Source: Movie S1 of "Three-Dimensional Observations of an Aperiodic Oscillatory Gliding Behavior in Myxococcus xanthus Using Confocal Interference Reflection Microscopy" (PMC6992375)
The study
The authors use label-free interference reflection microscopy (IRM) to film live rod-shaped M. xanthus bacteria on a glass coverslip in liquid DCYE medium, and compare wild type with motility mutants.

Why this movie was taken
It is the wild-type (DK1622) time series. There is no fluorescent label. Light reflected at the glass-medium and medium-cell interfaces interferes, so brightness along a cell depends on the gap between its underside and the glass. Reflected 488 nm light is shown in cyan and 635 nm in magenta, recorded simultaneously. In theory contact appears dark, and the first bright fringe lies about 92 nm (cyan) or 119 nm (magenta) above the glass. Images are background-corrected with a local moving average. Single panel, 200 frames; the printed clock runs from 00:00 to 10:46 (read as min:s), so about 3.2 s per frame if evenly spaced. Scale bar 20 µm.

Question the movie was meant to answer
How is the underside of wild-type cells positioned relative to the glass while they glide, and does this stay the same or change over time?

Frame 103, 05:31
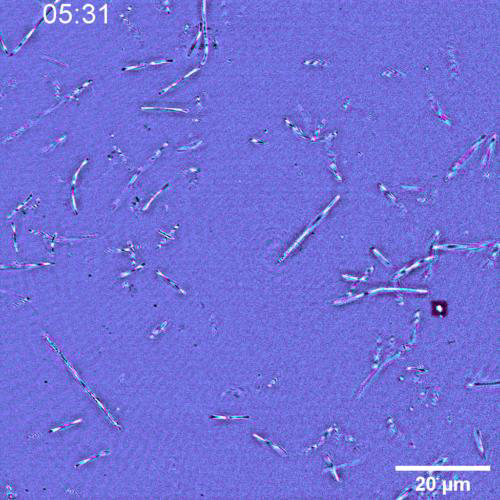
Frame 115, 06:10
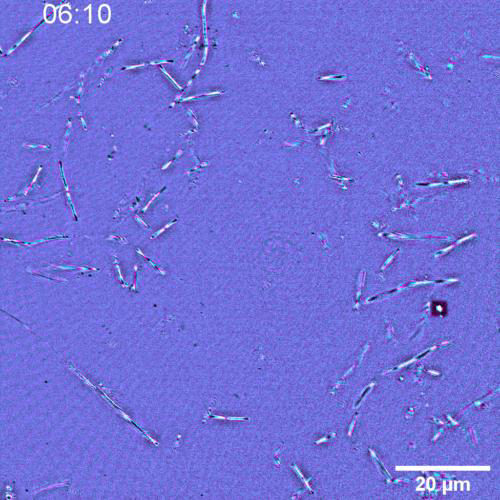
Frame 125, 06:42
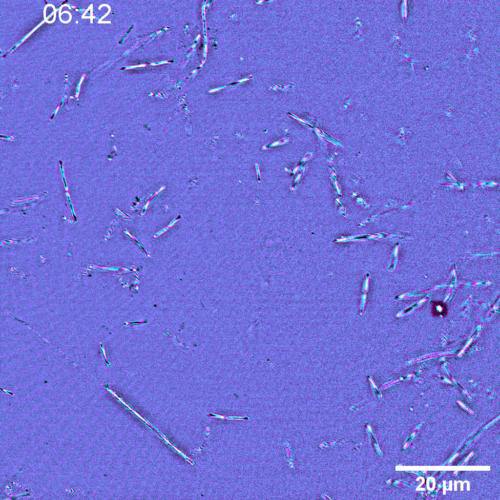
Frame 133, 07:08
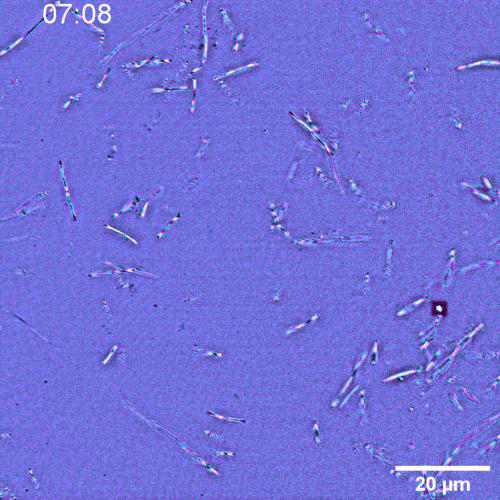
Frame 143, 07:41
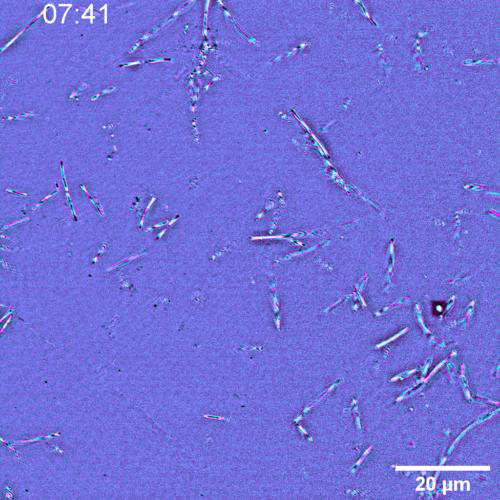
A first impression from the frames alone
A file keeps to its path while almost its whole underside leaves the near-glass zone. Seen: the file fades at 06:19-06:26, recovers, nearly vanishes at 06:36, and about six seconds later shows a long even underside further along the same line. Known: Agl-Glt traction needs coupling to the substrate. Inference: the file was carried through the lift by pili, by a linked cell or thread, or by drag. Continuous close adhesion along the body would then be unnecessary for short runs.

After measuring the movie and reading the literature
Long bacterium glides on, rear lifted from glass
One 26 µm gliding bacterium or chain kept moving forward while most of its rear faded from view above the glass for several seconds, but its front end usually stayed near the glass, so it may simply have been pulled or driven from the front.

What cannot be tested comes first. The force that moves this object is not identified: pilus mutants barely attach (median 0 and 0.5 objects per sampled frame, against 51 in wild type), and there are no flow beads or labelled pili.

The object is a 26 µm cell or end-to-end chain gliding down and right. The first reader saw it fade, almost vanish, and reappear further along. The fade is real. Rear two-thirds contrast falls from 53 to 21-23 in frames 123-124, recovers to 50-54, and falls again at 128-132. Static specks move at most 0.14 px, and a stuck neighbour keeps its fringes, so drift and focus do not explain it. It is one object: length is 25.0-25.9 µm in 11 of 11 marked frames, and the track is one band. It advances: 7 rear dips, 7 with net forward movement, 6.5-20.7 µm/min over partly overlapping windows. By hand marks the tip gains 1.85 µm from 122 to 124 and 3.16 µm from 127 to 131.

What the description missed is the front. In 7 of 7 rear dips the leading third is brighter than the rear, and fringes slope back from the tip, which suggests a rise to about 0.6 µm over about 7 µm (inference). The simplest reading is a tilted body with a front contact and a towed rear. A thin line behind it stays almost fixed, so it is not a tow line.

Several results go against a neat version. In frame 114 the front fades while the rear is bright. Another cell touches the tip in 123. From 124 to 125 the tip hardly advances and shifts 0.9 µm sideways. Two windows are slow. The step-speed test is mixed and noisy: median 8.6 in low-contrast steps versus 12.9 µm/min, rho -0.015. So continued advance is shown; unchanged speed is not.

One long ΔaglQ cell, chosen by eye, fades twice and reappears further along at 9.9 µm/min. AglQ was therefore not needed in that cell. Its front also weakens to 22-23 in frames 188 and 192, so a brief near-whole-body lift is not excluded there.

The source paper already reports that gliding cells are not firmly attached, shows a cell attached at its leading pole with a raised body, finds the same in ΔaglQ, and suggests pilus recoil. Other work shows isolated cells moving, or standing, by pili. What is left is an extra case: one object, repeated rear lifts during travel, with a lift that seems larger than 90-180 nm. It does not show Agl-Glt gliding without contact.

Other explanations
(a) Agl-Glt traction at the front contact. For: front usually near the glass; wild type has the motor. Against: one ΔaglQ cell shows the same fades while advancing. About 0.25. (b) Whole-body lift carried by pili or momentary loss of contact, as the first reader proposed. For: ΔaglQ frames 188 and 192; wild-type front fade in 114. Against: front brighter than rear in 7 of 7 wild-type rear dips. About 0.12 for this object. (c) Flow or drag by a neighbour. For: liquid dish; cells touch the tip in 119-124. Against: steady axial motion from frame ~82, continuing at 128-131. No beads. About 0.07. (d) Tow by the thin line. Against: it lies behind, and its main segment barely moves in 109-133. About 0.03. (e) Focus, drift or processing. Against: stable specks and neighbour; Fig S6 shows the k=30 correction raises contrast without moving peaks. Under 0.03. (f) A different cell. Against: constant length, one track. Under 0.03. (g) Roll, bending or motion within the 3.2 s scan as contributors to fading: about 0.15, not exclusive of the others.

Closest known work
Nearest: PMC6992375 (source, opened). Same: lifted body with leading-pole attachment while gliding, seen in wild type and ΔaglQ. Left as new: within one object, repeated rear fading during continued advance (7 dips), and a slope suggesting about 0.6 µm rather than 90-180 nm. PMC4731782 (passages opened): single-cell pili-driven motion in methylcellulose, with cells standing tethered by pili on polystyrene; there, vertical cells show no lateral movement, and no gap is measured. PMC3016331 (passages opened): isolated cells move by pili on polystyrene, similarly on glass; tethered cells have one end attached and the body lifted; no gap during travel. PMC4014417 (passages opened): argues for strong elastic attachments along the gliding cell; conditions differ. Upright walking in P. aeruginosa (Gibiansky 2010) was seen only as a citation, not opened.

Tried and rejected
Threshold end detection merged crossing cells with the tip and lost the rear in faded frames; its step speeds are not used. Debris phase correlation failed as cells crossed the patch; replaced by 17 static specks. Step speed against contrast gave mixed results, a lower median but no rank correlation; 1 µm fit noise equals about 20 µm/min per step, so it supports neither side. My first claim that the front stays near the glass throughout was withdrawn after frame 114 and ΔaglQ frames 188 and 192. Rear height was not estimated, since fringe order is lost. Filamentous cell or end-to-end chain: undecided. Other long wild-type objects were looked at (frames 40-55) but not measured.

